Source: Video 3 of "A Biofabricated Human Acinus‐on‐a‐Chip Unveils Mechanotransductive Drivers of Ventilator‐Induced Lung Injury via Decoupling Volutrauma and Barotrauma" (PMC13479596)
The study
The authors build a layered PDMS chip with human lung epithelial cells and human pulmonary microvascular endothelial cells on opposite faces of a thin porous PDMS membrane. Air pressure from above and suction from a pneumatic chamber below can be applied separately, to study mechanical injury from ventilation.

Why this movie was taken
It is part of the basic description of the device, meant to simulate the three-dimensional breathing movement of alveoli. The text cites it for the cell bilayer under periodic negative pressure (-70 mbar, 0.2 Hz, so one cycle per 5 s). The view appears to be transmitted light, without fluorescent markers. Printed labels give the magnification: 10X in the first frame, 20X in the last. No clock or scale bar is visible in these two frames, and playback speed is not stated. The epithelial cells are probably organoid-derived, but the movie caption does not say.

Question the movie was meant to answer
How do the membrane and its cell layers behave during repeated pressure cycles, and does their appearance change over time?

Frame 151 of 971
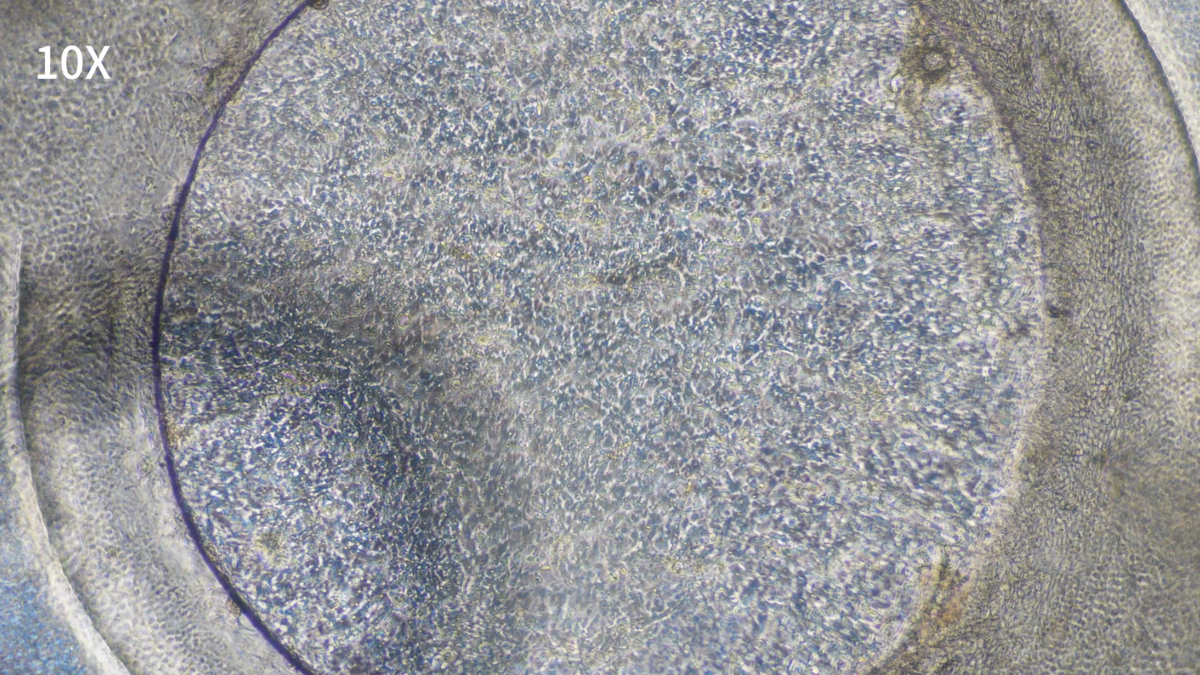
This chip rebuilds the alveolar wall, where air and blood are separated by an epithelium and a capillary endothelium on a shared thin support. Here lung epithelial cells line one face of a porous PDMS membrane and microvascular endothelial cells the other. In the lung, each breath stretches both layers together, while their junctions and matrix attachments must hold to keep the barrier sealed. The paper's animation places a second, non-porous membrane and the liquid-filled vascular chamber between the suction chamber and the cells, so suction should reach them through liquid. It draws both membranes as downward bowls even before assembly, so the resting sheet need not be flat. The movie tests whether the layers follow repeated cycles without detaching or tearing.

At this moment the cells form a dense, apparently continuous cover across the round window, probably the suspended membrane, with no obvious cell-free gap. Its grainy texture may combine two cell layers and the pores. On the surrounding rim, cells pack as a clearer cobblestone. In the paper's staining movie the epithelium is polygonal and the endothelium elongated, so cobblestone more probably means epithelium. A few clumps at the window's edge may be piled-up or dead cells. The broad shaded band may reflect surface curvature or uneven lighting; one frame cannot give the pressure phase, strain or barrier tightness.

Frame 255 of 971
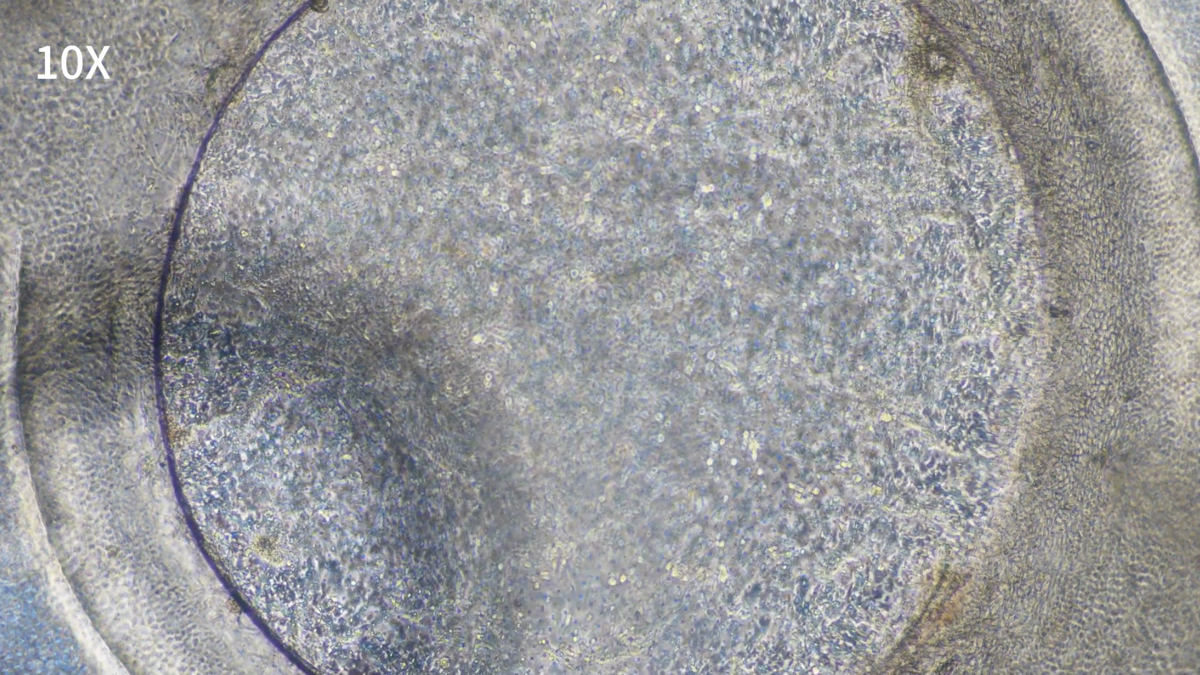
The suspended sheet swings out, returns and starts an opposite swing, stretching both cell layers with it. From the grainy state the cells soften into a cobblestone and spread outward from the window's centre. They turn round smoothly, come back, regain the grainy state all at once across the window, then spread outward again as the centre blurs and the margin stays sharp. Rim cells barely move, so the deformation belongs to the free membrane.

The central sheet is about 4.5% longer in both directions at the turning point than in the grainy state. Outward spread falls to almost nothing at the anchored edge, as in a dome. Because the cells return to their shortest projected spacing when the whole window is sharp, the grainy state is probably the nearly flat position, with doming to opposite sides before and after it. Focus does not tell which side is down, so neither dome can be called suction yet.

The turn is gradual and nearly mirror-symmetric; texture changes fast only near focus. This fits an externally driven elastic sheet rather than active cell contraction. No tear or peeling is visible, though leakiness is untested. Bright round bodies now visible centrally come into focus after the sheet, so they probably sit on its trailing face; nothing shows they have just detached. The shaded band stays fixed, so it is probably optical.

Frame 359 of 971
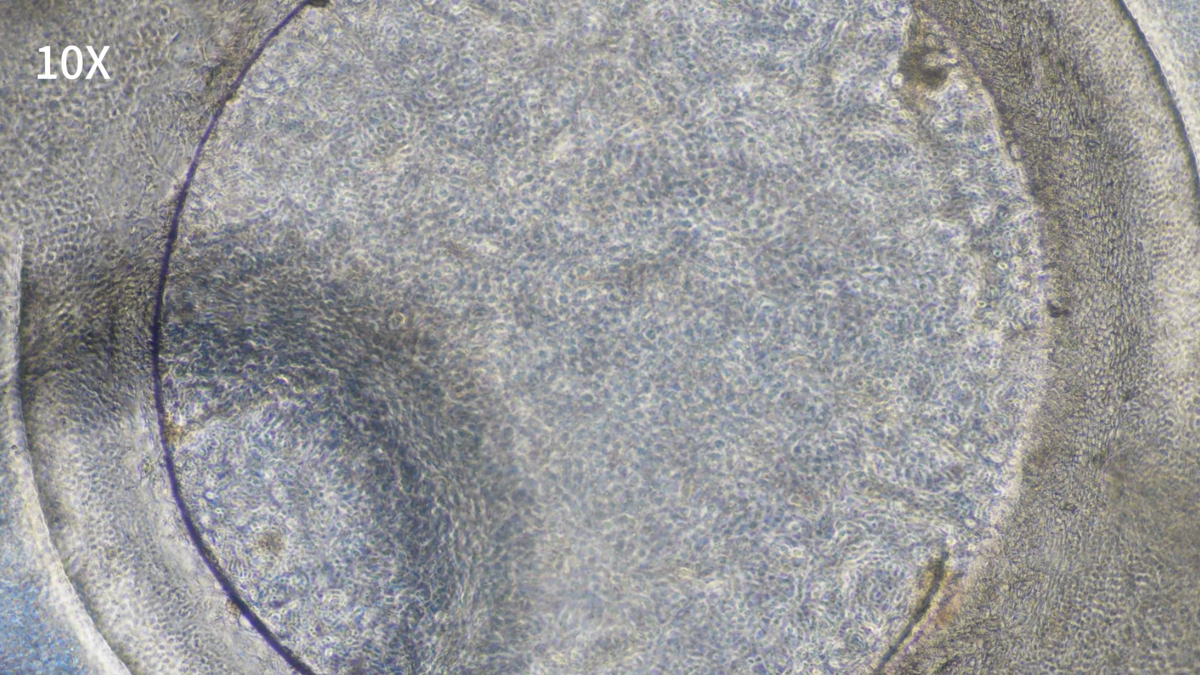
The bilayer completes the blurred-centre swing, passes back through its flat position and reaches the opposite dome. The centre is most blurred, and cells are spread furthest outward, at a smooth turning point early in the interval. Cells then draw back toward the centre, the whole window sharpens briefly, and they spread outward again as the soft cobblestone forms. The cobblestone is just past its own turning point now, so this is not a relaxed, flat sheet.

Central stretch is about 4.5% in the blurred-centre dome and nearly the same in the cobblestone dome. The cells are therefore stretched on both sides and least stretched in passing between them. A periodic suction could do this if the sheet starts bowed one way, or if liquid moving beneath it carries it past flat; the movie has no pressure trace to decide.

Spacing at this flat passage matches the previous one to within about 0.3%, and cells regain nearly the same pattern, so the deformation looks elastic. No gap or peeling appears, so cell-cell and matrix attachments seem to survive. The bright central bodies lose contrast as the sheet moves, so their earlier appearance was probably focus rather than shedding. The cobblestone fits epithelium, but defocus helps make this pattern.

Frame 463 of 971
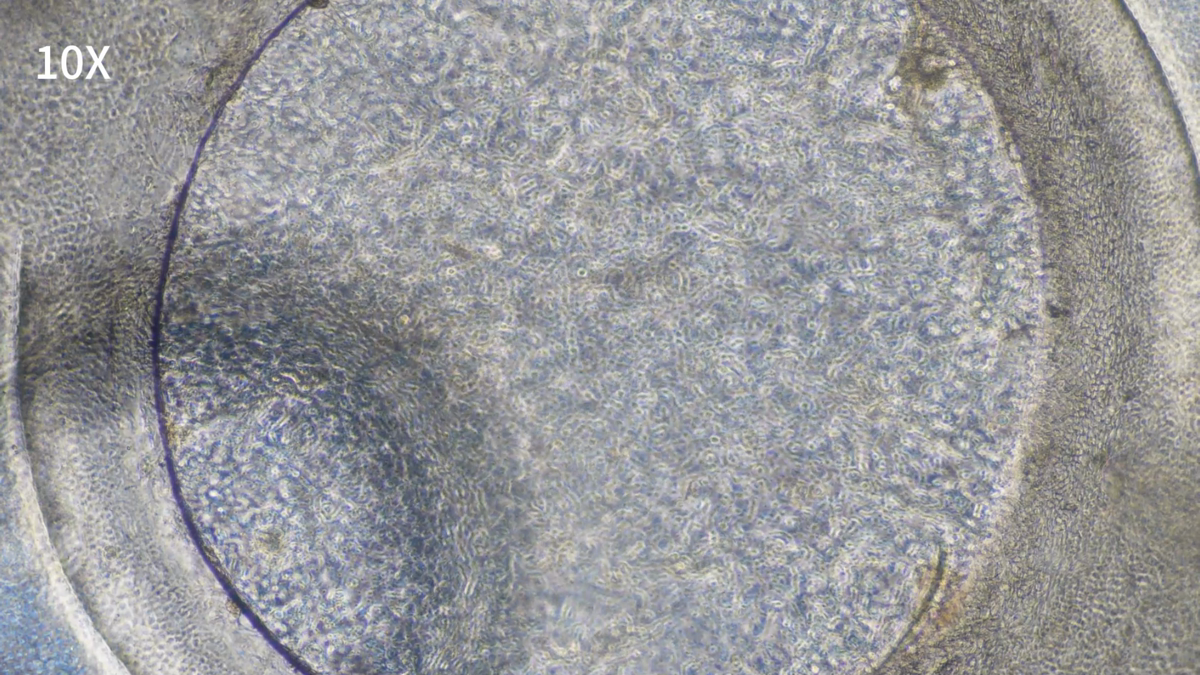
The bilayer swings from the cobblestone dome through flat into the blurred-centre dome, turns and comes back through flat, ending early in the next cobblestone swing. The same position recurs every 150 frames. That is the stated 5 s at 30 frames per second, so playback is probably real time with a steady rhythm.

The sharply focused zone shifts toward the anchored edge as the centre blurs and inward again on return, as expected from a deepening, then flattening dome. Cells also move sideways: those partway out shift radially outward by about 1% of the window's width, while the centre and anchored edge shift little. This leaves the central cells about 4.5% farther apart at the turning point, close to the value in the opposite dome. If the dome is a simple cap with a fixed edge, its height is roughly a quarter of the window's radius. Each pressure cycle thus stretches the cells twice, once to each side.

The bright central bodies keep their places on the sheet, so they are probably attached rather than floating. The wormlike outlines now seen come just past focus and probably reflect an intermediate focal height, not cell elongation. No new gap or peeling appears; barrier function remains untested.

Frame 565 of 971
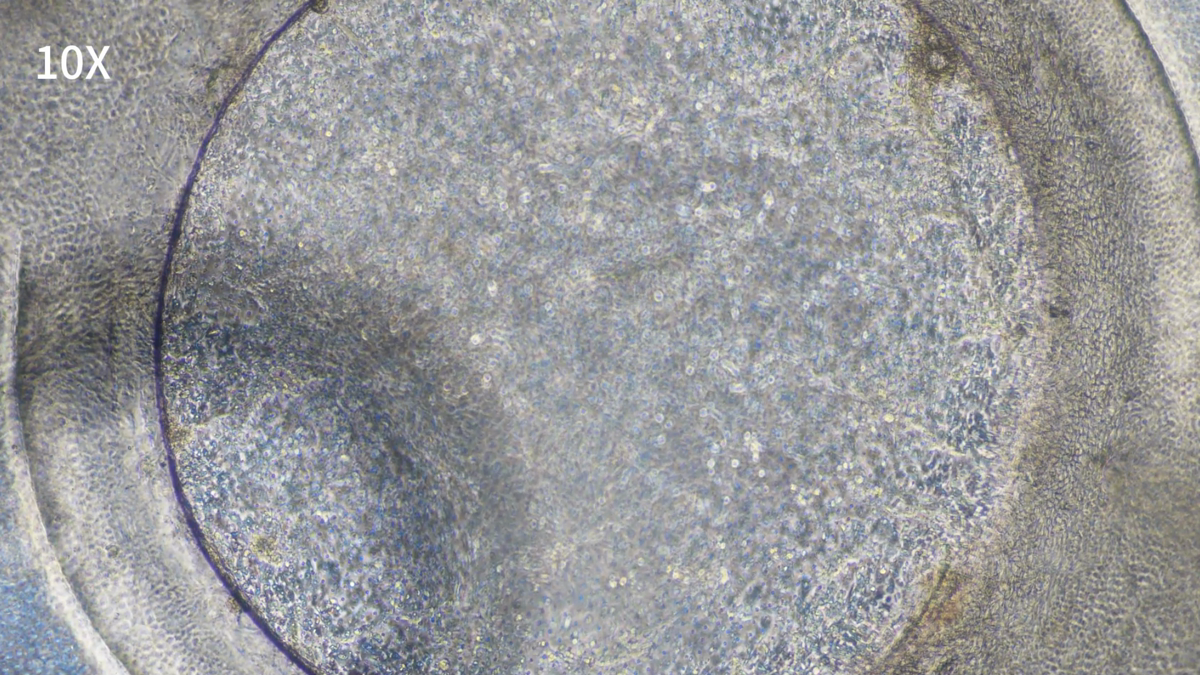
The bilayer rises into the cobblestone dome, turns, passes through flat and has almost reached the next blurred-centre dome. It retraces its path as expected if outside pressure and PDMS elasticity set the motion and the attached cells follow. The wormlike outlines appear on both departure and return, which supports focal height, not cell elongation, as their cause. The cobblestone phase turns smoothly rather than resting, and central cells are again about 4.5% farther apart there than in the flat, finely focused passage. What looks like a calm phase is therefore a stretched one.

The cobblestone swing takes slightly longer than the blurred-centre swing, about 86 against 64 frames between flat passages, although peak stretch is similar. Motion out and back is nearly symmetric within each swing, giving little sign of delayed recoil.

Across three cobblestone swings the peak stretch hardly changes, and each flat passage restores almost the same spacing and cell pattern. That argues against slipping, loosening or rearrangement over this short run. No new gap or peeling appears, suggesting that matrix attachments and cell-cell contacts still hold; finer junction damage would not be visible here.

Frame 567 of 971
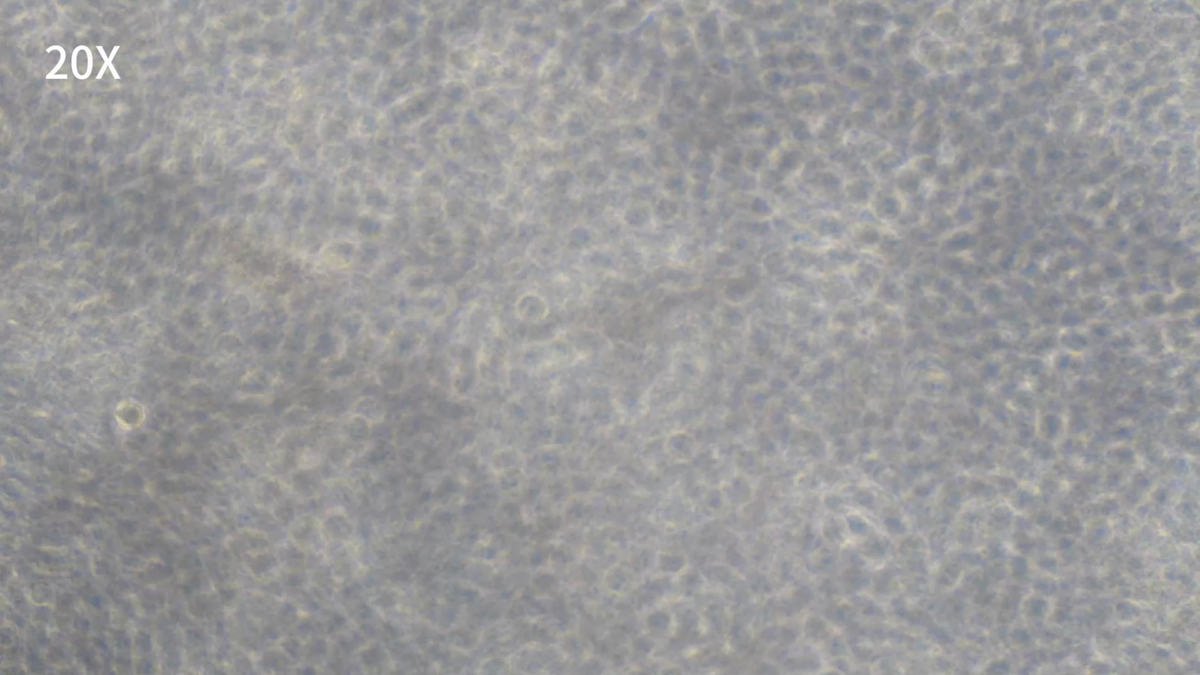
Nothing can be read as a cell response here, because the movie cuts to a 20X view, probably of the suspended sheet, and the same cells cannot be followed across the cut. The closer view shows a continuous cobblestone of small, closely packed, rounded to polygonal outlines with bright borders and darker interiors, and no obvious gap. In the paper's staining movie E-cadherin outlines just such a polygonal epithelium, while VE-cadherin marks elongated, looser-looking endothelial cells. The cobblestone is therefore probably epithelium, although the softness here means defocus helps shape it and the outlines should not be used to size cells.

Cell outlines are clear on one side and become soft and seemingly overlapping elsewhere. The sheet is probably curved or tilted through the focal plane, with the second cell layer and membrane adding blur. One round, bright-rimmed body stands out sharply, probably a rounded or dying cell on one face, though a bubble or debris is possible. With no anchored rim in view, the pressure phase is unknown; the soft cobblestone resembles one of the two domed positions seen at 10X.

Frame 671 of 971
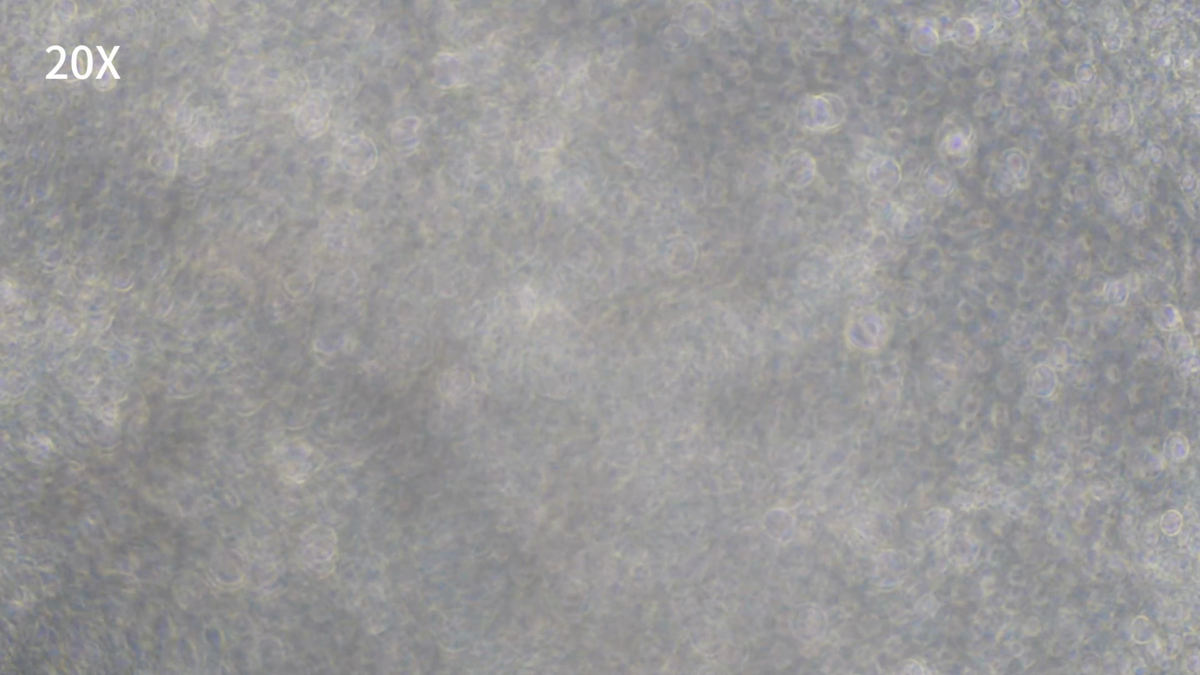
The bilayer swings out into its cobblestone dome, turns smoothly, passes through flat and nears the opposite dome, and at 20X the cells still move as one sheet with their membrane. Their outlines soften and firm up symmetrically around the turning point, so this is one smooth swing rather than slow settling. Neighbouring features move apart on both sides of focus and are closest when the sheet is sharpest. The cells are therefore stretched in both domes and least stretched in passing between them, as at 10X.

At that sharp passage two structures separate. A regular hexagonal array of tiny bright dots is probably the PDMS pores, and between them run fine, partly polygonal cell borders. The texture is far finer than the soft cobblestone, which is not a reliable guide to cell size or shape.

Just past focus, larger irregular round bodies stand out among the pore dots, probably rounded cells, vesicles or debris on the trailing face. They appear with focus, so this is no evidence of sudden blebbing or death. In the paper's staining movie, rounded E-cadherin-positive cells stand above the epithelial sheet, so some may be such cells. The round body noted earlier is sharp before flat, so it probably sits at a different height, perhaps on the opposite face. No tear or peeling is visible, though blur could hide small junction gaps.

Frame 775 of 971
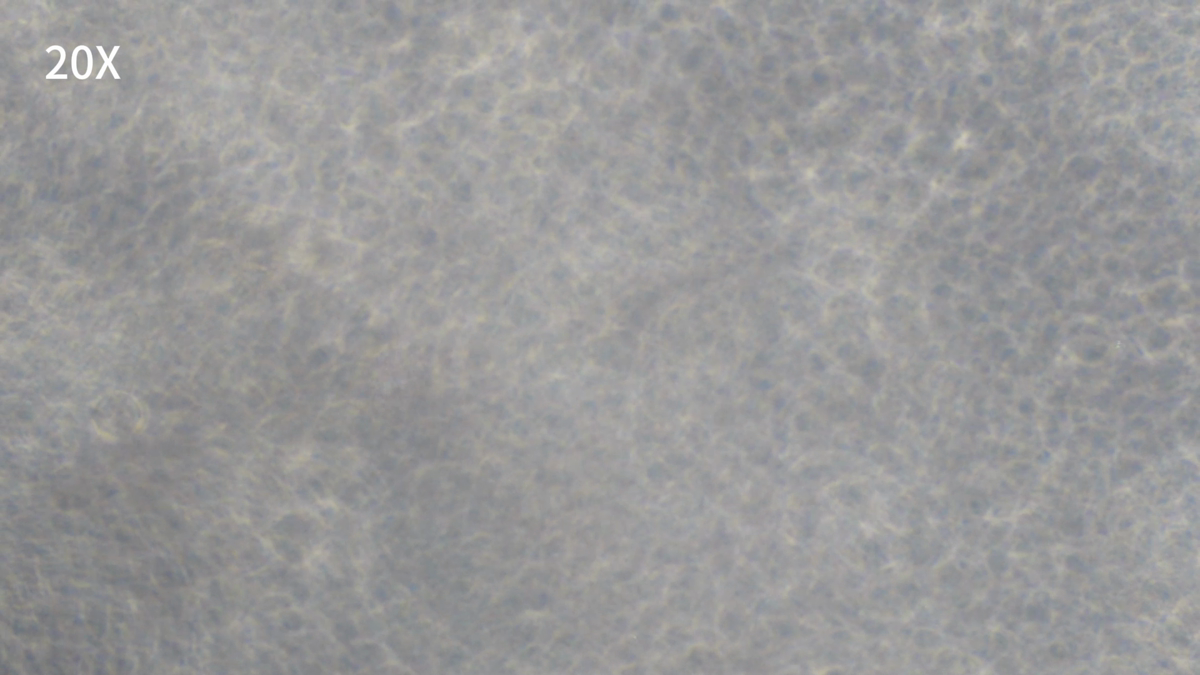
The bilayer reaches the blurred-centre turning point, recoils through flat and swings into the cobblestone dome, and has begun to come back. The motion is smooth throughout. The apparent quick snap is the brief passage through focus, where cell texture, pore array and round bodies sharpen, and the slow fading and firming of the cobblestone is a symmetric turn. There is no separate creep after release, so these frames give no sign of slow PDMS relaxation or of a delayed cell response.

The pore array adds an independent ruler, because pores belong to the membrane and cells may not. From flat to the turning points its projected spacing grows by about 5% in the blurred-centre dome and by about 7% in the cobblestone dome, against roughly 4 to 5% from following the image texture. The estimates differ and blur limits both, but they agree that the membrane and the cell pattern stretch on both sides of flat.

A short dark line near the centre is sharp at flat, present on both sides of it and lost in strong blur, so it need not be a slack fold. The round bodies keep their places through recoil, as expected if they are attached. No gap or peeling appears, so the layers seem to survive this cycle too.

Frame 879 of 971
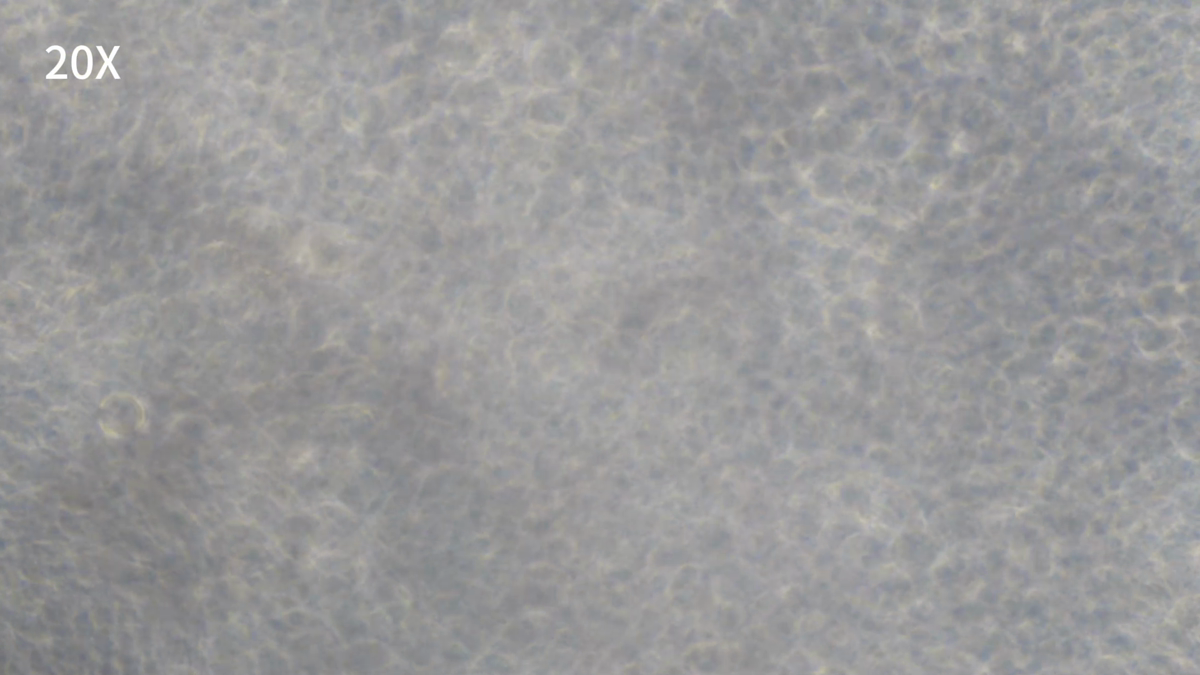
The bilayer completes the return to flat, a full blurred-centre swing and another flat passage, and is now heading into the next cobblestone dome. The cells come back to nearly the same places at each flat passage, and the patterns of corresponding passages one cycle apart are almost identical, so the deformation looks elastic with no lasting rearrangement.

The blurred-centre phase is again a smooth turn: features move apart by about 5%, stop, and draw together along the same path. The round bodies blur toward the turning point and resharpen after it simply because the sheet moves farther from focus and back. Attachment of both cell layers to the membrane is the simplest reason for this repeatable motion, since floating cells should lag or drift in the liquid.

A grainy elongated patch, probably debris or clumped cells, and a round body beside the shaded area reappear in place on both passes, so both are probably attached. The short dark line is visible just before and after the blurred-centre turn as well as at flat, and is lost only in strong blur, so its fading follows focus and does not show a fold being pulled tight. No gap or peeling is visible, but sealing remains untested.

